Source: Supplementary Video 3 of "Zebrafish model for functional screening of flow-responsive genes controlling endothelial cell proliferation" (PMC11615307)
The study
The authors use living zebrafish embryos, with and without blood flow, to test candidate genes for a role in endothelial cell proliferation in the intersegmental vessels (ISVs) of the trunk. Genes are knocked down by injecting morpholinos (MOs) at the 1-4 cell stage.

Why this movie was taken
It belongs to the controls for the knockdown screen, in which blood flow in the ISVs is measured in embryos given a gene-specific or a non-targeting control MO. Tg(gata1a:dsRed) embryos carry fluorescently labelled erythrocytes, shown here in greyscale. Embryos were imaged at 72 hours post fertilisation on a ZEISS Axiozoom V16 at 240 frames per second; erythrocyte speed was measured with TrackMate after thresholding. An opening title card says that control morphant embryos were imaged at high speed; whether later parts show other morphants or the tracking itself is not certain. Playback speed is not stated and no clock is visible in the frames seen. Scale bar 100 µm.

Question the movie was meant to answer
How do labelled erythrocytes move through the ISVs, and can their speed be measured by tracking to compare blood flow between MO treatments?

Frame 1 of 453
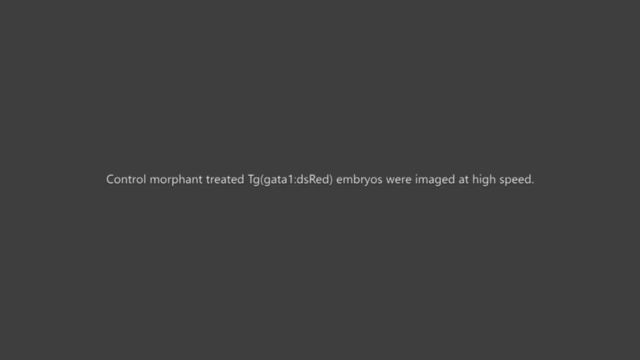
The system is the trunk circulation of a zebrafish embryo at three days. The heart drives blood down the dorsal aorta. Arterial intersegmental vessels (ISVs) carry some of it dorsally between the somites to the dorsal longitudinal vessel, and venous ISVs return it ventrally to the posterior cardinal vein. From other work, ISVs at this age are only about one erythrocyte wide, so the cells tend to pass in single file, and their speed follows the pressure drop, heartbeat and lumen calibre. The endothelium senses the resulting shear stress and adjusts its gene expression and proliferation.

Erythrocytes carry DsRed because the gata1a promoter is active in the erythroid lineage, so each cell serves as a natural flow tracer while plasma and vessel wall stay unlabelled. Tracking these cells tests whether a knockdown alters flow itself; if it does, a change in endothelial proliferation could be secondary to altered shear rather than a direct effect of the gene. The non-targeting morpholino sets the baseline, including any effects of injection.

No embryo is visible yet: this frame is a title card naming control morphants imaged at high speed. Whether their ISVs are perfused, and how fast, therefore remains to be seen.

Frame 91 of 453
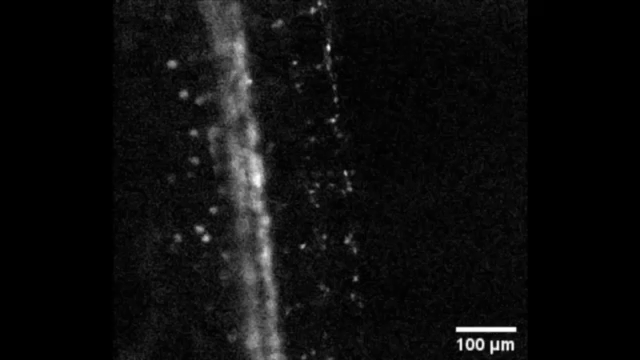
The control morphants have a well-filled trunk circulation. DsRed-positive erythrocytes crowd the axial vessels into a nearly continuous longitudinal band, in which a narrow, brighter stream lies beside a broader, more diffuse one. These are probably the dorsal aorta and the posterior cardinal vein, overlapping in this widefield view, although the frame alone cannot assign them. Cells here are too dense and superimposed to follow within one frame.

On the flank beside the narrow stream, small bright beads form a longitudinal row parallel to the axial vessels, and sparser specks lie between the two. The row is probably the dorsal longitudinal vessel and some of the specks erythrocytes in ISVs, thinned out because narrow lumens admit few cells at a time. That would make this flank dorsal, put the aorta on the expected side, and make single-cell tracking practical; other specks could be autofluorescent pigment cells.

The opposite flank holds larger round bodies and one faint, elongated one. They lie where no ISVs should run if it is ventral, so they may be resident DsRed-positive cells, arrested cells or autofluorescence.

This first view of the embryo shows erythrocyte distribution, not speed or direction.

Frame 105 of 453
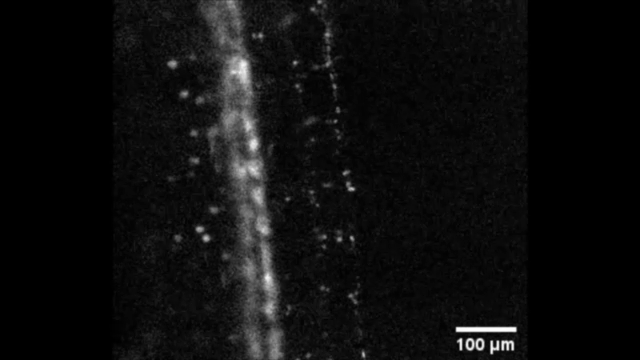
The control morphant's circulation is running down from the peak of a heartbeat. Aortic erythrocyte clumps stream toward the upper end of the trunk for about 150 µm in all, while their advance falls by half, from nearly 18 to about 8 µm per exposure. In the broader stream cells move the opposite way, about 100 µm at a nearly constant 8-10 µm per exposure. Strong pulsation in one vessel and steadier counterflow in the other fit aorta and vein.

The ISVs are perfused, and they lie on the finely speckled flank, which supports calling it dorsal. Elongated erythrocyte signals lie along oblique paths between the axial vessels and the beaded dorsal longitudinal vessel. They shift toward the axial vessels, as expected of venous return. The beads along the longitudinal vessel also rearrange, while some specks stay put, so circulating cells and stationary signal are mixed here.

The larger round bodies on the ventral flank, and the elongated one, do not move. They could be autofluorescent cells, resident DsRed-positive cells or arrested blood cells; tracking must exclude such fixed signal to avoid underestimating speed.

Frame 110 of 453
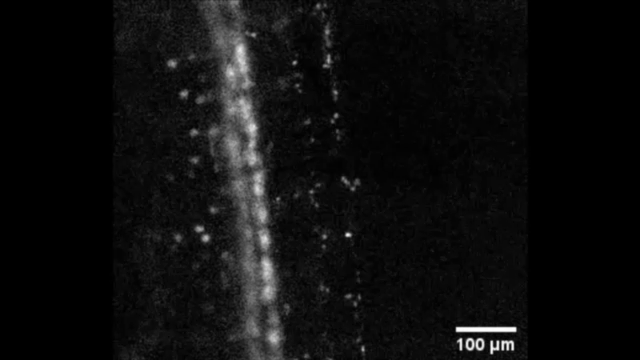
Erythrocytes now travel both ways through the control morphant's ISVs, as expected where arterial and venous segments alternate. At one segment, a cell-sized signal advances dorsally by roughly 15 µm and overlaps another at the dorsal longitudinal vessel, probably arterial delivery. In the next segment toward the top, an elongated signal moves ventrally by a similar distance, strengthening the earlier reading of venous return. Where that segment meets the longitudinal vessel, the signals rearrange into a V, as cells turn the junction one after another, perhaps through a small side loop.

The narrow axial stream, probably the dorsal aorta because it lies on the ISV side, resolves into clumps that advance about 20-25 µm toward the upper end of the trunk. If it is the aorta, the tail lies that way. Their pace keeps falling, from about 7 to 5 µm per exposure, so the beat is passing into its low-pressure phase, while the broader stream still carries cells the other way at 8-9 µm. The vein thus runs faster than the aorta at this point in the cycle. The round bodies on the ventral flank remain fixed.

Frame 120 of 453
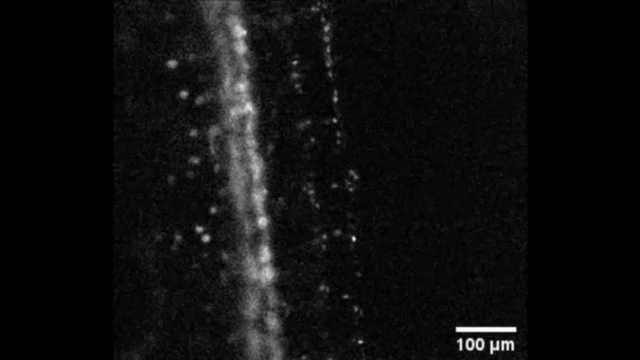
The control morphant's two axial vessels carry erythrocytes in opposite directions, which supports the aorta and vein assignments. Clumps in the narrow stream advance about 30 µm toward the upper end, while cells in the broader stream go nearly twice as far, about 60 µm, toward the lower end of the trunk and so probably heartward. Both slow a little, the aorta to about 3 µm per exposure and the vein to about 7. The aorta is therefore near its diastolic minimum, while the vein, filled through the capillary bed, keeps draining.

Venous return continues through the ISVs. A cell leaves the V-shaped junction and travels roughly 20 µm ventrally, slower than the aortic clumps, as expected for narrow vessels of higher resistance.

At the next segment, the overlapping pair separates: one signal continues dorsally while the other heads ventrally. These cells probably crossed in projection, in overlapping left and right ISVs. Such crossings could make tracking swap identities.

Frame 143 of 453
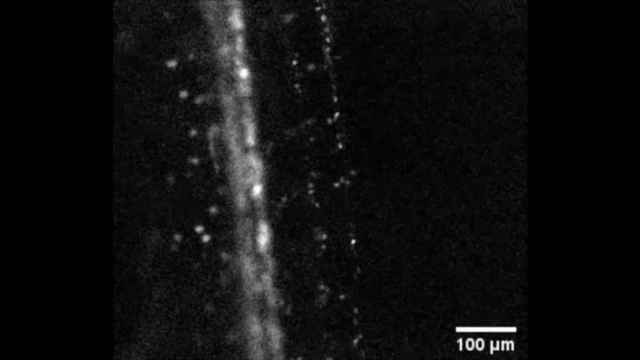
The trunk circulation passes through the slowest part of a heartbeat, probably late diastole, and the next push begins at its end. In the aorta, two bright erythrocyte clumps keep their spacing while advancing roughly 50-60 µm toward the upper end of the trunk. Their pace is only about 2-3 µm per exposure until the last few, when it climbs to about 7. The broader stream is faster, carrying cells nearly 100 µm the other way at 4-7 µm per exposure, as expected of venous drainage that outlasts the arterial pulse.

In the longitudinal vessel on the dorsal side, an erythrocyte glides about 25 µm toward the lower end, around half the aortic pace, and closes on a signal that has hardly moved at the ISV junction, where the two nearly fuse. Faint streaks mark oblique ISV paths back toward the axial vessels.

Every fifth movie frame repeats the one before, so these 23 frames hold 18 exposures. If each lasts 1/240 s, which is unconfirmed, the aortic clumps average roughly 0.7 mm/s.

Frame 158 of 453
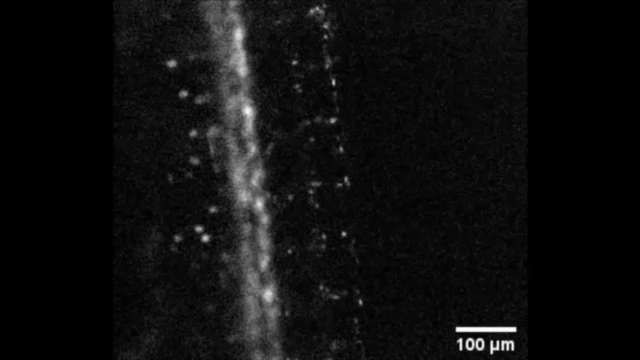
A systolic surge drives the aorta. Erythrocyte clumps accelerate from about 10 to nearly 20 µm per exposure, several times the preceding pace, and cover about 200 µm toward the upper end of the trunk. A compact clump and the elongated one behind it keep their order, so this is a real acceleration rather than a wrong match. The vein responds later and less, rising only from about 4 to 8 µm per exposure. At 240 distinct exposures per second the aortic peak would be 4.7 mm/s, above the median peaks of 1.3-3.1 mm/s reported along the aorta at this age (PMC9251365), so absolute speeds remain provisional.

The small vessels also pick up. One bright erythrocyte emerges from an arterial ISV near the top, enters the longitudinal vessel and moves about 35 µm toward the lower end. Further down, another that had rested at the longitudinal vessel turns ventrally and covers about 20 µm, probably entering a venous segment. Because that cell paused before moving, not every motionless dorsal speck is background: some may be erythrocytes held at low-flow branch points, which tracking should retain as slow flow. The ventral bodies remain fixed.

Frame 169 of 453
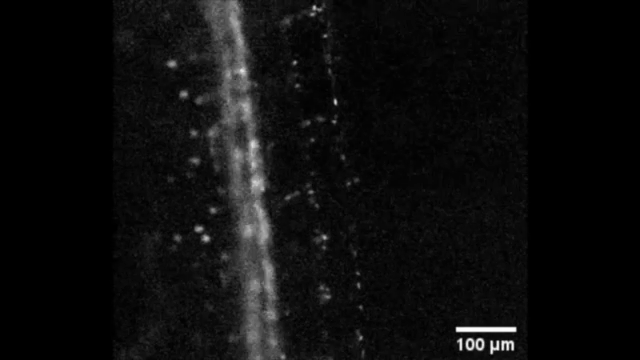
The systolic surge wanes. Aortic clumps still travel about 120 µm toward the upper end, but their advance falls smoothly from 18 to about 8 µm per exposure, while the vein holds at about 8. Because the decline is continuous across distinct exposures, it reflects the heartbeat; only the two near-motionless steps, shared by every vessel, are repeated frames.

The control morphant's venous return is now easier to follow. A bright erythrocyte leaves the dorsal longitudinal vessel at one junction and creeps about 20 µm ventrally into an ISV. Behind it, another cell glides about 30 µm along the longitudinal vessel toward that junction, at 3-5 µm per exposure. In the next segment down, one cell nears the axial vessels and disappears into their glare, and a second, elongated signal follows on the same path. This resembles single-file drainage, the regime that suits tracking.

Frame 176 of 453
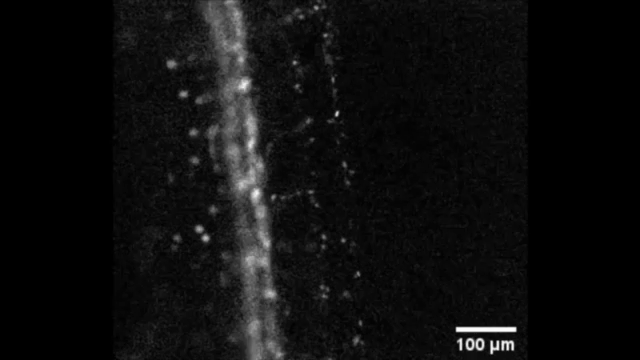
The aorta keeps slowing as the heart's pressure pulse decays. Its erythrocyte clumps still move toward the upper end of the trunk, covering about 30 µm, but their later steps are roughly half the early ones. The vein hardly follows: it carries cells about 50 µm the opposite way and loses only a tenth of its speed. Venous flow is thus both later and less pulsatile than aortic flow, as a model of this network driven by a pulsatile pressure also predicts (PMC10721208).

One erythrocyte in the dorsal longitudinal vessel covers about 20 µm toward an ISV junction, slowing from about 4-5 to 2 µm per exposure, so the decline reaches this small vessel too. One short step shared by all vessels is a repeated frame.

In one venous ISV, erythrocytes now form a single-file row about 20 µm apart, and the leading cell moves roughly 30 µm ventrally to the edge of the axial vessels. Such spacing suits tracking, although an average speed should cover whole heartbeats.

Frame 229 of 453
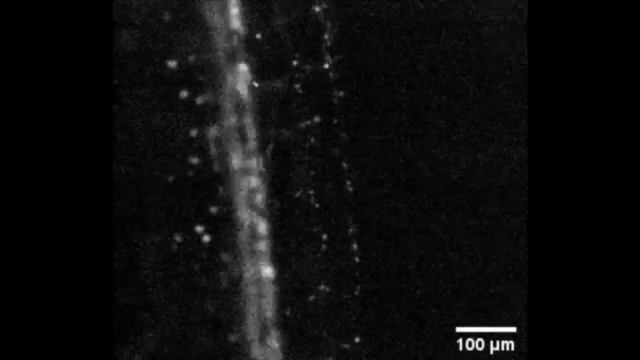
One heartbeat ends and the next begins, in the aorta and small vessels alike. Aortic clumps creep at about 2 µm per exposure, then surge about 66 frames after the previous onset, peak near 20 and are still moving at 16 at the end, always toward the upper end. The vein speeds up more gently, from about 4 to 9.

The pulse reaches the control morphant's dorsal vessels, where two widely separated erythrocytes slow down and speed up together. One glides along the longitudinal vessel to an ISV junction, nearly stalls, then turns ventrally into the ISV and accelerates. Well down the trunk, another erythrocyte in the longitudinal vessel creeps through the slow phase and then races to the next junction.

The fixed ventral bodies rule out movement of the whole embryo. The slow phase is probably diastole and the recovery the next systolic push. These vessels change speed less than the aorta does, which fits partial damping, and pauses in them are slow flow. Two compact, probably erythrocyte signals also appear beside the axial vessels, but their direction is not yet clear.

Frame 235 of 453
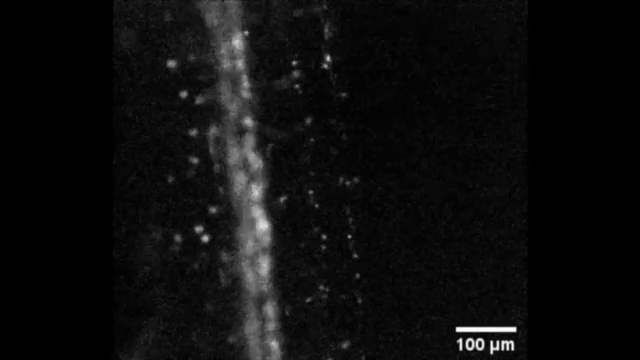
Several ISVs now carry erythrocytes in parallel, probably as separate branches driven by the same arterial pressure. In one apparent venous segment, an elongated cell moves ventrally by roughly 25 µm and reaches the edge of the axial vessels. In the next segment toward the top, another creeps only about 15 µm the same way. One of the compact signals I could not orient earlier also slips ventrally into the axial glare, so it was probably draining. Near its path, a blurred signal shifts about 25 µm dorsally, perhaps a deeper erythrocyte in an arterial ISV on the other side.

The systolic surge is fading: aortic clumps advance about 60 µm toward the upper end, slowing from about 15 to 9 µm per exposure, still several times faster than the slower ISV cell, consistent with higher resistance in narrow vessels. One step shows almost no movement in any vessel; it is a repeated frame rather than a physiological stall. At the dorsal junction, one signal separates from a resting speck, perhaps a newly delivered cell turning along the longitudinal vessel.

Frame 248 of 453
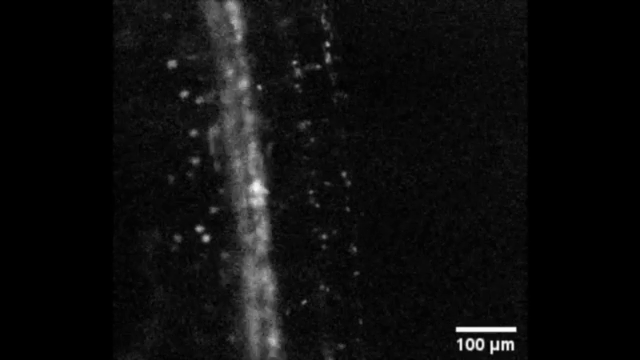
The aorta is passing into the low-pressure phase of a heartbeat, as its erythrocytes slow progressively. A bright clump can be followed for about 50-60 µm toward the upper end of the trunk, while the pace falls from about 8 to 3 µm per exposure. The slowing is smooth across distinct exposures, so it fits waning flow toward diastole rather than a sampling fault. The vein, by contrast, moves about 85 µm the other way and slows only slightly.

One ISV erythrocyte drains ventrally by nearly 30 µm, also slowing as it reaches the axial vessels. There it overlaps the aortic clump, probably crossing the aorta in projection on its way to the vein, so part of the clump's late brightness may be superposition. Further down the trunk, a cell creeps only 5-6 µm ventrally.

Toward the top, cells form a short row between the longitudinal vessel and an ISV. Another emerges at the aortic edge and inches about 10 µm dorsally, perhaps entering an arterial ISV.

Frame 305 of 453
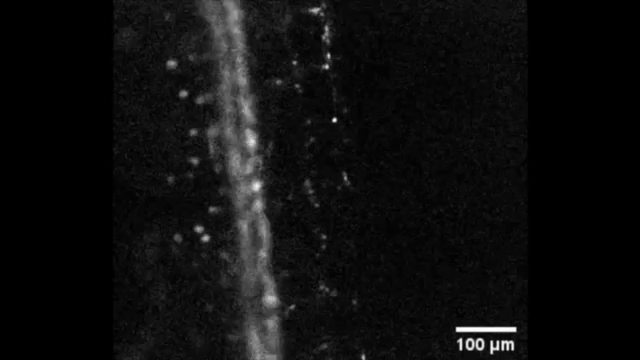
The trunk circulation goes through a whole pulse: low-pressure creep, surge and decay. Aortic clumps move only about 2 µm per exposure at first. From about two-fifths of the way through, a new push, probably systole, takes them to about 20 µm per exposure toward the upper end, and by the end they are back to about 5. The vein peaks later, near 12 µm per exposure the other way, and is still fast when the aorta has slowed.

The small vessels follow. Toward the top, the short row of erythrocytes moves dorsally into the longitudinal vessel, indicating an arterial ISV. Blood divides at that junction: many cells turn toward the upper end and the next ISV there, while one bright cell goes the other way, covering about 90 µm at 5-6 µm per exposure before nearly stopping at the venous junction. The cell waiting at the aortic edge stays nearly still during the slow phase, then advances about 40 µm dorsally with the surge, strengthening its arterial assignment. Such stop-and-go motion confirms that arterial cells can pause without being arrested.

The ventral bodies remain fixed, so embryo movement does not explain the surge.

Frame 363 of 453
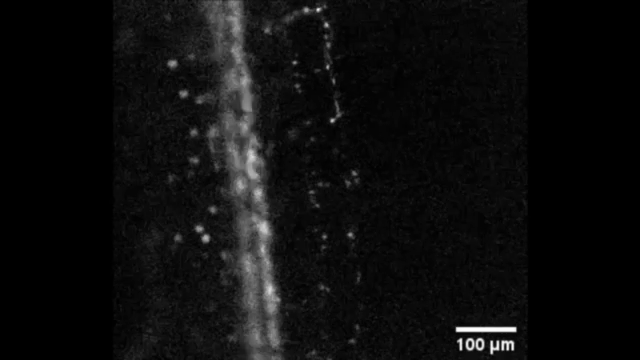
A complete dorsal loop is now visible in the control morphant: blood rises through the arterial ISV near the top, runs along the longitudinal vessel and drains through the next venous ISV. The bright erythrocyte that raced down the longitudinal vessel now turns ventrally and travels about 80 µm down the ISV; it dims, probably as the ISV dives out of focus. The row behind it advances in single file, its leading cell reaching the same junction as more cells fill the arterial limb. From the arterial junction other cells still run toward the upper end, so this one segment feeds venous ISVs on both sides.

Another pulse passes through, about 66 frames after the last. Aortic clumps slow to about 2 µm per exposure, then surge to nearly 20 toward the upper end and fall to about 13. The row's leader and the draining cell creep through the slow phase and speed up with, or a few exposures after, the aorta, by a smaller factor. That response fits damping by narrow, compliant vessels.

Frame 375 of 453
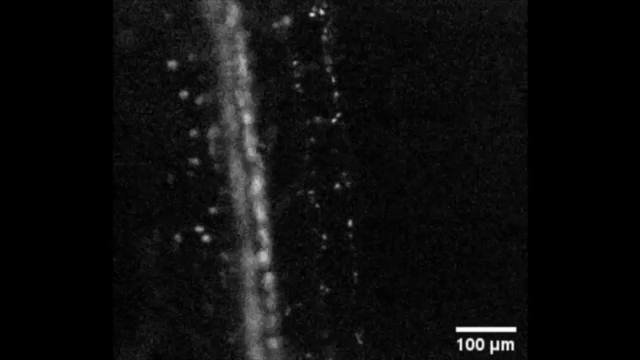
The aorta returns to the low-pressure phase, probably diastole, after the last surge. Its erythrocyte clumps advance about 25 µm toward the upper end in the first step, then only about 4-12 µm in each later one. At this pace they separate into an orderly row roughly 40 µm apart, whose order can be followed throughout, making these matches firmer than those during surges.

The dorsal vessels slow but keep draining. The leading cell of the arterial row turns ventrally at its junction and goes about 20 µm into the venous ISV, while a follower takes its place. At the next junction down, a cell also moves ventrally.

Below that junction, an erythrocyte in the longitudinal vessel creeps about 20 µm toward the upper end, opposite to the direction seen higher up. The vessel therefore has no single direction: flow probably runs locally from each arterial ISV to the nearest venous one. Tracking should therefore measure speed per segment, regardless of sign.

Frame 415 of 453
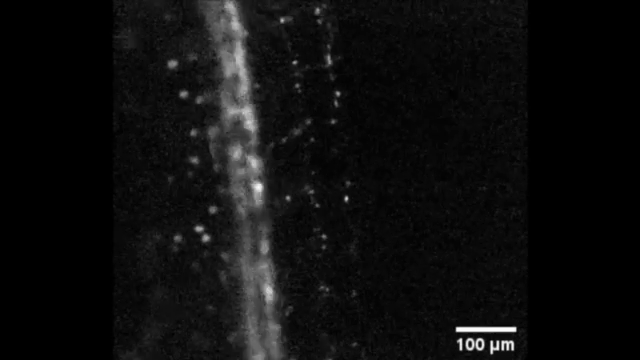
Two opposing streams of erythrocytes line up along one mid-trunk ISV path. Venous cells come down from the dorsal junction and nearly stall halfway. From the aortic edge, another cell creeps dorsally about 30 µm, then hurries another 35-40 µm, with a second close behind. By the end they form an oblique row that almost spans the segment, but it is not one column of draining cells: the ventral part moves dorsally, probably in an arterial ISV of the other side overlapping in projection.

The dorsal rush coincides with a new heartbeat. Aortic clumps creep at about 2 µm per exposure for most of the interval, then surge to nearly 19 toward the upper end, about 66 frames after the last onset.

The erythrocyte creeping toward the upper end along the longitudinal vessel continues about 40 µm to the next junction, approaching a venous branch, which supports locally directed flow. It slows through the low-pressure phase and speeds up with the push. A compact cell deep in that branch moves ventrally, so it is draining.

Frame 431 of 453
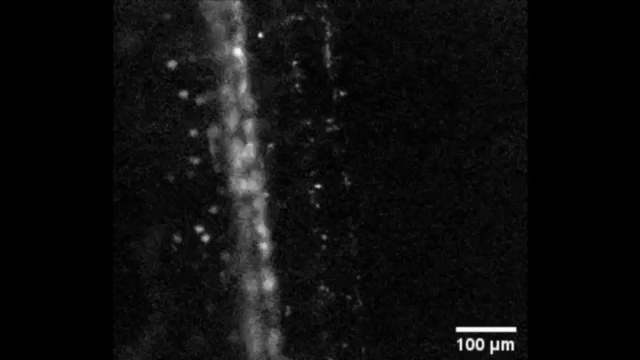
A systolic surge is now decaying: aortic clumps move about 200 µm toward the upper end while slowing from nearly 19 to 9 µm per exposure. The vein carries cells about 110 µm heartward and is still gaining speed for much of this time, so its peak lags the aortic one.

The control morphant's venous ISVs drain with the pulse, which bears out local routing from the longitudinal vessel. The erythrocyte that had been creeping toward the upper end reaches its junction, turns ventrally and enters the ISV, covering about 55 µm in all and moving faster inside than before the turn. Ahead of it in the same ISV, the deep compact cell moves ventrally into the axial glare, confirming that it was draining. Near the top, another cell descends about 45 µm.

In the mid-trunk segment the oblique row breaks up. The cells moving dorsally overlap the stalled venous ones and then separate beside them, and the ventral half empties of distinct signal. Oppositely moving cells that overlap in this way would be easy to swap in tracking, and erythrocyte number is a poor proxy for speed.

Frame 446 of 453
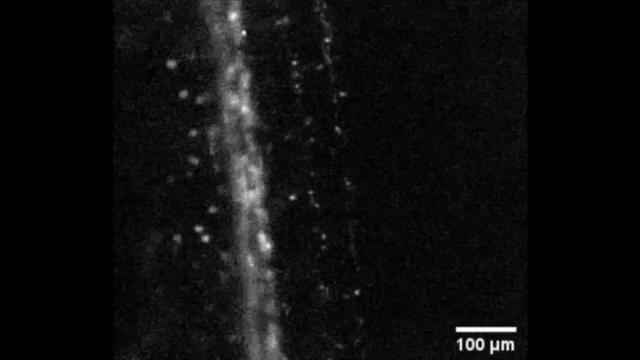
The aorta runs down into a low-pressure phase, probably diastole, while a venous ISV keeps draining. The aortic clumps stay in order as they move toward the upper end. They cover about 55-65 µm, slowing from about 8 to 2.5 µm per exposure, and the trailing clump nearly catches the one ahead. The vein still moves about 90 µm the other way and slows only slightly.

In the mid-trunk, a bright erythrocyte, probably the one that recently turned off the longitudinal vessel, leaves two specks that stay behind and travels about 50 µm ventrally. It slows only from about 5 to 3 µm per exposure; the short steps that all vessels share are repeated frames. Such persistence suggests that the ISV damps the pulse. Averaged here, aortic flow is barely faster than this ISV, so my "several times faster" depends on the phase and the segment.

Near the top, another cell drains about 27 µm to the axial edge, while signals in the longitudinal vessel barely move. A single trunk thus contains fast and almost stalled segments, so comparing morphants requires several ISVs and whole heartbeats.

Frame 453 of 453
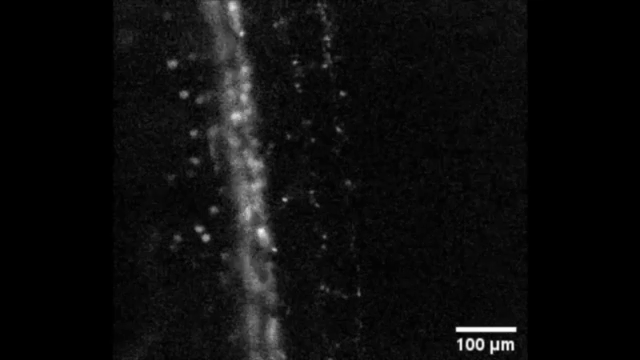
The control morphant's aorta is near its slowest phase, probably late diastole, while the vein and an ISV continue to drain. The bright aortic clump creeps only about 10-15 µm toward the upper end of the trunk, but cells in the vein move roughly 35 µm heartward, about three times as fast. The draining mid-trunk erythrocyte covers 12-15 µm ventrally, matching the aortic pace, which supports pulse damping in that ISV. Two steps show almost no motion in any vessel; they are repeated frames rather than stalls.

A small signal separates from the aortic clump and edges about 10 µm dorsally, perhaps an erythrocyte entering an arterial ISV. Further down, faint signals line up between an ISV and the longitudinal vessel, in an unreadable direction.

The movie ends having shown only a control: ISVs are perfused and individual erythrocytes can often be followed. Comparing knockdowns still requires a verified frame rate, exclusion of fixed signal, and averaging over segments and heartbeats.

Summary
The heart of this control morphant drives erythrocytes through a trunk countercurrent. The aorta carries them toward the upper end of the trunk, probably tailward, and the vein returns them the other way throughout. Arterial ISVs feed the dorsal longitudinal vessel and venous ISVs drain it. DsRed, expressed in the erythroid lineage, makes each erythrocyte a flow tracer.

After the title card (frame 1), the trunk appears already perfused (frame 91). Five aortic surges follow, starting near frames 144, 210, 274, 340 and 406, so a heartbeat lasts about 66 frames. In each, aortic pace rises from about 2 to 20 µm per exposure and decays. The vein varies only from about 4 to 10, and peaks later. One loop, up an arterial ISV, along the longitudinal vessel and down a venous ISV, is pieced together over frames 248-363; its arterial ISV also feeds the segment above. In one mid-trunk ISV path, cells moving dorsally meet stalled venous cells (375-431), probably in overlapping left and right vessels. The perfusion pattern shows no lasting change.

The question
Partly. Erythrocytes pass through ISVs one at a time or in short rows, dorsally in arterial segments (frames 248-363) and ventrally in venous ones (169, 431-453), pausing at junctions and speeding up with each beat. Many can be followed for 50 µm or more, so tracking looks feasible in sparse ISVs. Overlapping vessels with opposite flow (120, 375-431) make identities insecure, and fixed signals must be excluded.

Relative speeds are readable, because one frame in five simply repeats the last and the rest advance regularly. Absolute speed is not secure. If each distinct exposure lasts 1/240 s, the heart would beat about 275 times a minute and the aorta would peak near 4.7 mm/s, both above published values at this age (186 beats per minute; median aortic peaks 1.3-3.1 mm/s; PMC9251365). The playback rate therefore needs confirming. Only a control is shown, with no tracking overlay, so the movie cannot compare MO treatments.

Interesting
First, the longitudinal vessel carries erythrocytes away from one arterial junction in both directions (frames 248-363), and toward the upper end further down (375-415). Flow probably runs from each arterial ISV to the nearest venous one, giving its endothelium patchy shear. I am confident of the directions, less of the cause. Mapping arterial and venous ISVs with an endothelial reporter, then occluding one by laser, would test it.

Second, the pulse is damped on its way through the network. Aortic pace changes about tenfold within a beat, one venous ISV about threefold with a delay of about a tenth of a beat, and the vein about twofold with a longer delay, so the vein outruns the aorta in diastole. The pattern recurs in every beat, so I am fairly confident of it; compliance and resistance as the cause are guesses. Recording heart and trunk together, and altering vessel stiffness or calibre, would test it.

Third, the round ventral bodies never move. They could be resident DsRed-positive blood cells, arrested cells or autofluorescence. I am sure they are stationary, but not what they are. Imaging non-transgenic siblings and other emission channels, plus confocal imaging with endothelial and blood-cell markers, would distinguish these.

